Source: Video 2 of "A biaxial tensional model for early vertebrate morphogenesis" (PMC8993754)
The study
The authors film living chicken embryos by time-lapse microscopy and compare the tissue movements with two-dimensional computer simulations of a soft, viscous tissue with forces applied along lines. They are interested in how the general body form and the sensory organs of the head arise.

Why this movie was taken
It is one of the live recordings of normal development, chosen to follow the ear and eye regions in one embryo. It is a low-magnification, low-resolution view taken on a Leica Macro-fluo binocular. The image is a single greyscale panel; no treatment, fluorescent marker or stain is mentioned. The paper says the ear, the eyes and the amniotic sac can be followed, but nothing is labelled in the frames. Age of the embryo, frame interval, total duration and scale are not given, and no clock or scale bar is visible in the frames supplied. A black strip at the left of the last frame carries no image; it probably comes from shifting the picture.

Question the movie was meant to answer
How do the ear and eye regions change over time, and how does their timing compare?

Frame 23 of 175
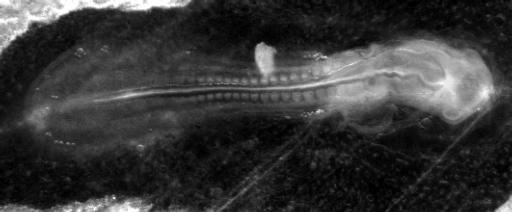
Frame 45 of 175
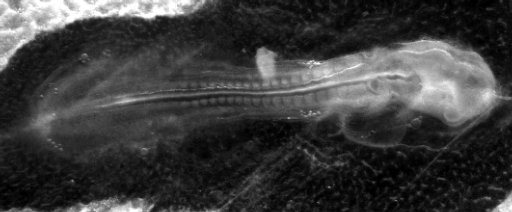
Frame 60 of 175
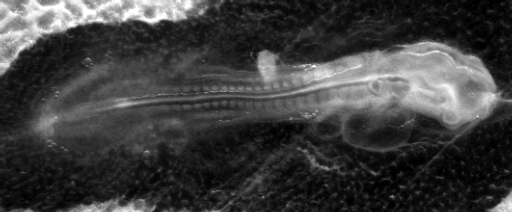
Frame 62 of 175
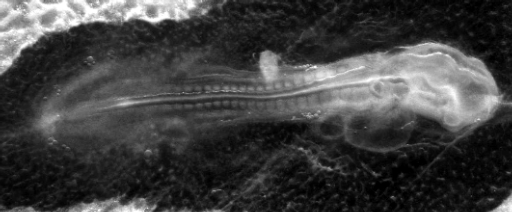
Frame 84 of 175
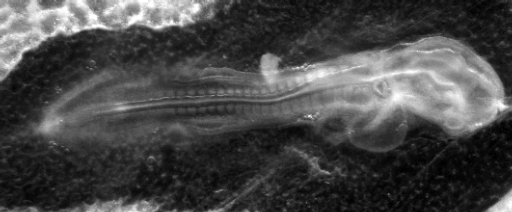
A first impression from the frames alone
The tail fold seems to rise along a line drawn much earlier, which fades and then returns. Seen: in about frames 15-45 a fine curved contour runs just outside the large droplet and outside the small single droplet. It weakens by about 55-65 and is hard to find at 75-101. A sharper arc appears at 110-130 in nearly the same place relative to those droplets. The notes treat the later arc as new. Inference: the presumptive tail or lateral amniotic fold may form on a pre-existing tissue boundary that flattens or leaves focus before lifting. This bears on the authors' idea of forces acting along lines. Droplets are imperfect tissue markers and could slide.

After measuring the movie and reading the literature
Tail arc appears where an earlier line faded
On one side of the tail in one filmed chick embryo, a fine curved line fades, and a sharper fold-like arc later appears within about 2 pixels of where the surrounding image texture carries the place of the first line, though a view from above cannot prove it is the same tissue.

As the chick embryo's tail forms, folds of membrane rise to enclose it. The test that would settle whether one of these folds uses an older line, dye marks on both sides followed by sections, cannot be made from a movie. What follows concerns 1 flank of 1 embryo.

The sequence of line, fade and arc is real. The early line is about four times stronger than parallel control strips in frames 10-45, is at control level by about 60, stays there to about 109, and is followed by an arc from 110-116. Its mid-segment position is 1.1 px before and 1.7 px after the gap, in droplet coordinates. Near the large droplet the fade is less complete. Brightness steps in the recording do not coincide with the fade or return.

Droplets are poor tissue marks: one group moved about 20 px relative to the other two, and droplets ended up along the arc. With droplets masked, image flow carries points on the early line to within 2 px of the late arc in 20 of 20 runs, but these runs overlap. The line was the closest of seven starting positions in 15 of 20; in the other five a start 3 px away did better. Carried backwards, the arc reached the early line within 2 px in 16 of 20, failing near the small droplet. An earlier run gave a poorer result, 6 of 18. The method followed the visible area opaca edge to within 0.5-1.5 px. It therefore supports agreement to about 3 px and cannot separate neighbouring structures or layers.

The best reading is that the arc forms at or very near a boundary already present. That it is the tail amniotic fold is inference: the frame cuts it before any closure. Whether the line flattens or passes out of focus is undecided: the large droplet looks ring-like in the middle period, but the small one does not follow the line's contrast. Force and cause are untested.

Five other movies were opened and none covers this region and period. The source paper argues for pre-existing rings in general; I did not find this line in the passages and three figures opened. The nearest paper opened describes the ectamnion, along which anterior and lateral amniotic folds arise. What would be new is a tail-side case of that rule, with an invisible phase.

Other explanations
(a) Two different structures lying close together (early: edge of the mesoderm or bright embryonic mound; late: a new fold within a few px or in another layer), about 35%. FOR: complete mid-segment gap of some 50 frames; flow resolves only about 3 px and cannot separate layers; near S the match is poor. AGAINST: starts 9 px away land 4.4 px or more off in 39 of 40.
(b) Coincidence made by droplets sliding to the fold, about 10%. FOR: one droplet group moves 20 px and droplets line up on the late arc. AGAINST: agreement survives masking the droplets; the comparison of landing point and arc is made within the same frame.
(c) Focus or illumination alone hiding one unchanged line, about 5%. FOR: the large droplet looks ring-like in about 60-105 and compact before and after; line contrast correlates with its contrast, rho 0.47. AGAINST: the small droplet's does not (rho 0.15); fade and return do not match the brightness steps. No clean focus gauge was available, so tissue moving through focus stays open.
(d) Wrinkle of the vitelline membrane, low: straight diagonal wrinkles keep their own course while the line follows the curved embryonic edge.

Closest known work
PMC5566219 (opened at passages): nearest. A horseshoe-shaped ectodermal thickening, the ectamnion, appears from HH10, is the presumptive amnion/chorion boundary, and the anterior and lateral amniotic folds arise along it; dye labels support the boundary, with some mixing. Same: folds rising on a pre-existing line. Left as new: a possible tail-side case, seen live in one flank, with a phase in which the line is not visible; not described in the passages read.
PMC3960272 (opened at passages): four folds in chick, posterior one with an 18 h delay; asks about the proamnion and anterior fold.
PMC9574641 (opened at passages): review; caudal fold meets the others; cells in the folds align in concentric lines of tension during closure.
PMC3163621 (abstract only): mouse single posterior amniochorionic fold; different geometry.
PMC8993754 (source, opened at passages): pre-existing rings as a general model; this line not reported.

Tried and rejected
First automatic droplet tracking lost its targets; replaced by hand-seeded positions with local refinement. First flow run without masking droplets replaced by masked runs. Starting flow at a fixed n=1 instead of on the observed line gave a poorer match and is kept as evidence against. Near S (u 0.15-0.35) the late ridge is contaminated by the third droplet group and was not used for the position averages. Fixed-window fade measurement could miss a drifting line; repeated along the flow path. Lattice contrast as a focus gauge was inconclusive. My first version said that tissue starting 9 or more px away always ended 4 px or more off; a check has cases at about 2.9 px and a check one at 2.9 px, so this is withdrawn.

